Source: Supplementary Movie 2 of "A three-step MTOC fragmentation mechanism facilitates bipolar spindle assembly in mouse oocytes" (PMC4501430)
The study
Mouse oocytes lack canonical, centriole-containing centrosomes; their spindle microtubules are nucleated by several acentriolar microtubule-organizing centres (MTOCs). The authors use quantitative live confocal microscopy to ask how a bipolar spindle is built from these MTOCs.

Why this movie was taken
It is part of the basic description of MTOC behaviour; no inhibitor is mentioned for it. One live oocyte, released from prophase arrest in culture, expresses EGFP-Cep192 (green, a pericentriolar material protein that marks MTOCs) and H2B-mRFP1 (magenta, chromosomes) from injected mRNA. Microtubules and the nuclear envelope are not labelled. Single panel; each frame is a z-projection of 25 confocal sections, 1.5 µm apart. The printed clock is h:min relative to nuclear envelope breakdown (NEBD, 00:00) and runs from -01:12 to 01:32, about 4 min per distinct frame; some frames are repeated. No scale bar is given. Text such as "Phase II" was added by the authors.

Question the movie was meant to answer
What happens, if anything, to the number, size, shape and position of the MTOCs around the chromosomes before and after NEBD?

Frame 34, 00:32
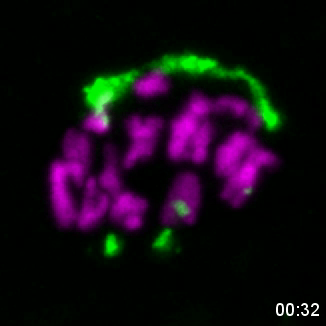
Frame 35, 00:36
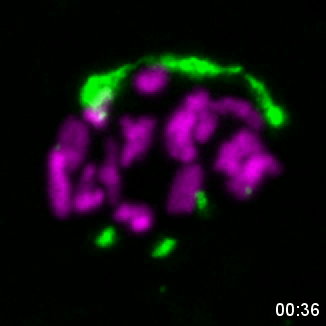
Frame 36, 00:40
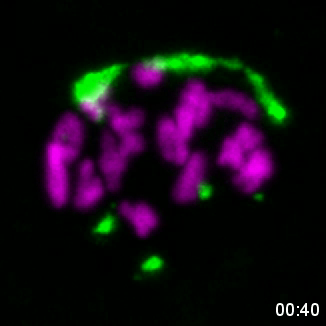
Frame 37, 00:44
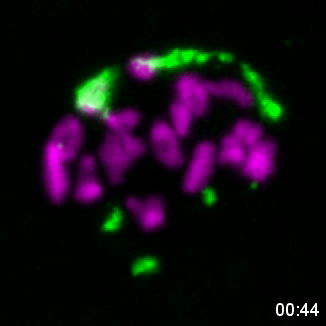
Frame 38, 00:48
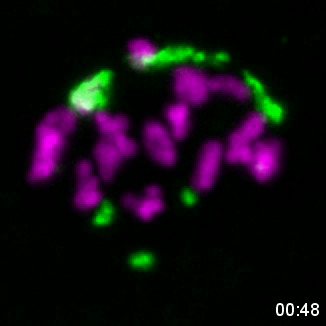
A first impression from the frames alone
Bivalents appear to leave the chromosome mass through the two gaps where the MTOC ribbon breaks. Seen: the single bivalent lying under the ribbon beside the clump moves up to the failing link at 00:32-00:36. It overlaps the end of the bar at 00:40-00:44, sits in the gap at 00:48 and lies outside the arc by 00:56. At the second gap, between bar and tip piece, a curved bivalent lies beneath at 00:48, spans the gap at 00:56 and is outside the arc by 01:04. At the first gap the bivalent arrives as the link fails; at the second the Cep192 gap opens first. Inference: a chromosome, or the microtubules and chromokinesin force around it, may help sever or widen a softened ribbon, or bivalents may simply escape where the barrier is already open. The usual account of fragmentation invokes KIF11 sliding and does not need a chromosome at the break. Alternative: the bivalents pass above or below the ribbon and only cross it in projection.

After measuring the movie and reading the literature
Chromosomes move outside a breaking MTOC ribbon
In one mouse oocyte, two chromosome pairs come to lie outside a ribbon of spindle-organizing material as it breaks, but the first passes over the end of a ribbon piece and the second gap opens before any chromosome reaches it, so the chromosomes are unlikely to be what breaks the ribbon.

What cannot be tested comes first. The movie is a z-projection of one oocyte without labelled microtubules, so it cannot show whether chromosome and ribbon share a plane or what force acts. More oocytes and the original stacks are needed.

After nuclear envelope breakdown a long Cep192 ribbon arches over the chromosomes. Between 00:32 and 01:04 it splits into a clump, a bar and a tip piece, and both named bivalents come to lie outside it (2 of 2). The first reader suggested that they leave through the gaps and may help make them.

Neither passes cleanly through a gap (0 of 2). At the first, the bivalent is 6.7 px from the link when it parts, which favours the proposal, but 19-26% of the ribbon is as close to chromatin around that time. The bivalent then overlaps the bar's end over 295 of 627 px, with the gap beside it. At the second, the ribbon parts at 00:36, re-touches and parts again by 00:44, while chromatin is 20-27 px away. The bivalent arrives at 00:52-00:56 and overlaps the bar as well. So a chromosome was close to one of two breaks.

Across this oocyte, chromosomes spread outward (mean distance 64 to 87 px) while MTOCs move inward (100 to 82 px), and chromosomes go from outermost in 2 of 9 sectors to 8 of 10. The crossings fit that wider rearrangement. It is not general: in Movie 1 MTOCs stay farther out on average while they gather at poles. There one bivalent does get outside a Cep192 bar that never breaks, but the bar also turns, so this is partly bar rotation. In one published panel with KIF11 inhibited, MTOCs begin outside the chromosomes and merge inside a ring of them.

The best reading, about 70% and limited to this oocyte, is that chromosomes individualize and spread while an already loosened ribbon breaks by another process. The paper attributes fragmentation to KIF11 with inhibitor evidence, and reports individualization. Later work describes movement along the spindle surface, although another paper places chromosomes inside the microtubule ball at 1 h 30. Also against my reading, ribbon nearer chromatin was dimmer before the breaks.

What is left as new is small: the timing of two bivalents and two gaps in one oocyte, absent from the text and figures I saw. Whether bivalent 1 hastened the first break stays open, at about 6%.

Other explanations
(a) A chromosome, or force around it, severs or widens the ribbon. For: at gap 1 the bivalent is 6.7 px away when the link parts, and ribbon nearer chromatin is dimmer in frames 29-35. Against: 19-26% of the ribbon is equally close without breaking there; gap 2 parts at 20-27 px; the paper finds fragmentation needs KIF11 even in BicD2-CT oocytes (Fig. 3f,g), though that does not exclude a local aid. About 8% for gap 1, 2% for gap 2.

(b) Bivalents escape because a gap opened a barrier. For: at gap 2 the gap comes first and the chromosome second. Against: 2 of 2 bivalents overlap the ribbon; chromosomes pass at the clump and tip; in Movie 1 one gets past an unbroken bar. A narrow ribbon is not a closed barrier in 3D (inference). About 12%.

(c) Crossing in projection only, at different heights. For: z-projection; Cep192 and H2B coincide over almost half of bivalent 1. Not testable. Compatible with the main reading, about 60% as a contributor (inference).

(d) Chromosomes hardly move and the ribbon retreats or turns. For: MTOC mean distance falls from 100 to 82 px in frames 32-42; the Movie 1 bar turns. Against: chromosome mean distance rises 64 to 87 px, and bivalent 1 moves from y=84 to 52 in frames 34-38. Both contribute; as sole cause about 8%.

(e) Drift or display artefact. Against: the channels shift relative to each other, frames are distinct, little saturation. Under 3%.

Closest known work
Nearest: PMC4501430 (opened; source). Same movie and experiment: KIF11 fragmentation, individualization, and a monastrol panel with chromosomes outside merged MTOCs. Different: no account of where bivalents are when the ribbon breaks.

PMC12457643 (opened, passages): chromosomes travel along the spherical spindle's surface to the prometaphase belt, citing Kitajima 2011 (not opened). Same surface arrangement; no ribbon breaks.

PMC5797964 (opened, passages): MTOCs fragment at NEBD and sort along a central array. Against my reading: it places control chromosomes inside the microtubule ball at 1 h 30.

PMC11423871 (opened, passages): chromosomes repel one another perpendicular to the axis in MII metaphase oocyte spindles; a later stage, no MTOC breaks.

PMC7253481 and PMC6168266 (opened, passages): kinetochores in bipolarization; MTOC fragmentation changing forces on bivalents. Neither addresses crossings.

Left as new: only the descriptive timing of two bivalents and two gaps in one oocyte.

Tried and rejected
A general rule that chromosomes and MTOCs exchange inner and outer positions: seen in the main movie, not in Movie 1, so dropped. The Movie 1 crossing as proof of chromosome motion alone: the bar also turns. Brightness against chromosome distance: sign changes with time. Watershed tracks: reliable for bivalent 1; others merged or split, so bivalent 2 was measured by column edges. Ribbon tracing worked. Movie 7 opened: no chromosome label. Searches found no report of bivalents crossing MTOC breaks; they cover titles and abstracts of open papers only.

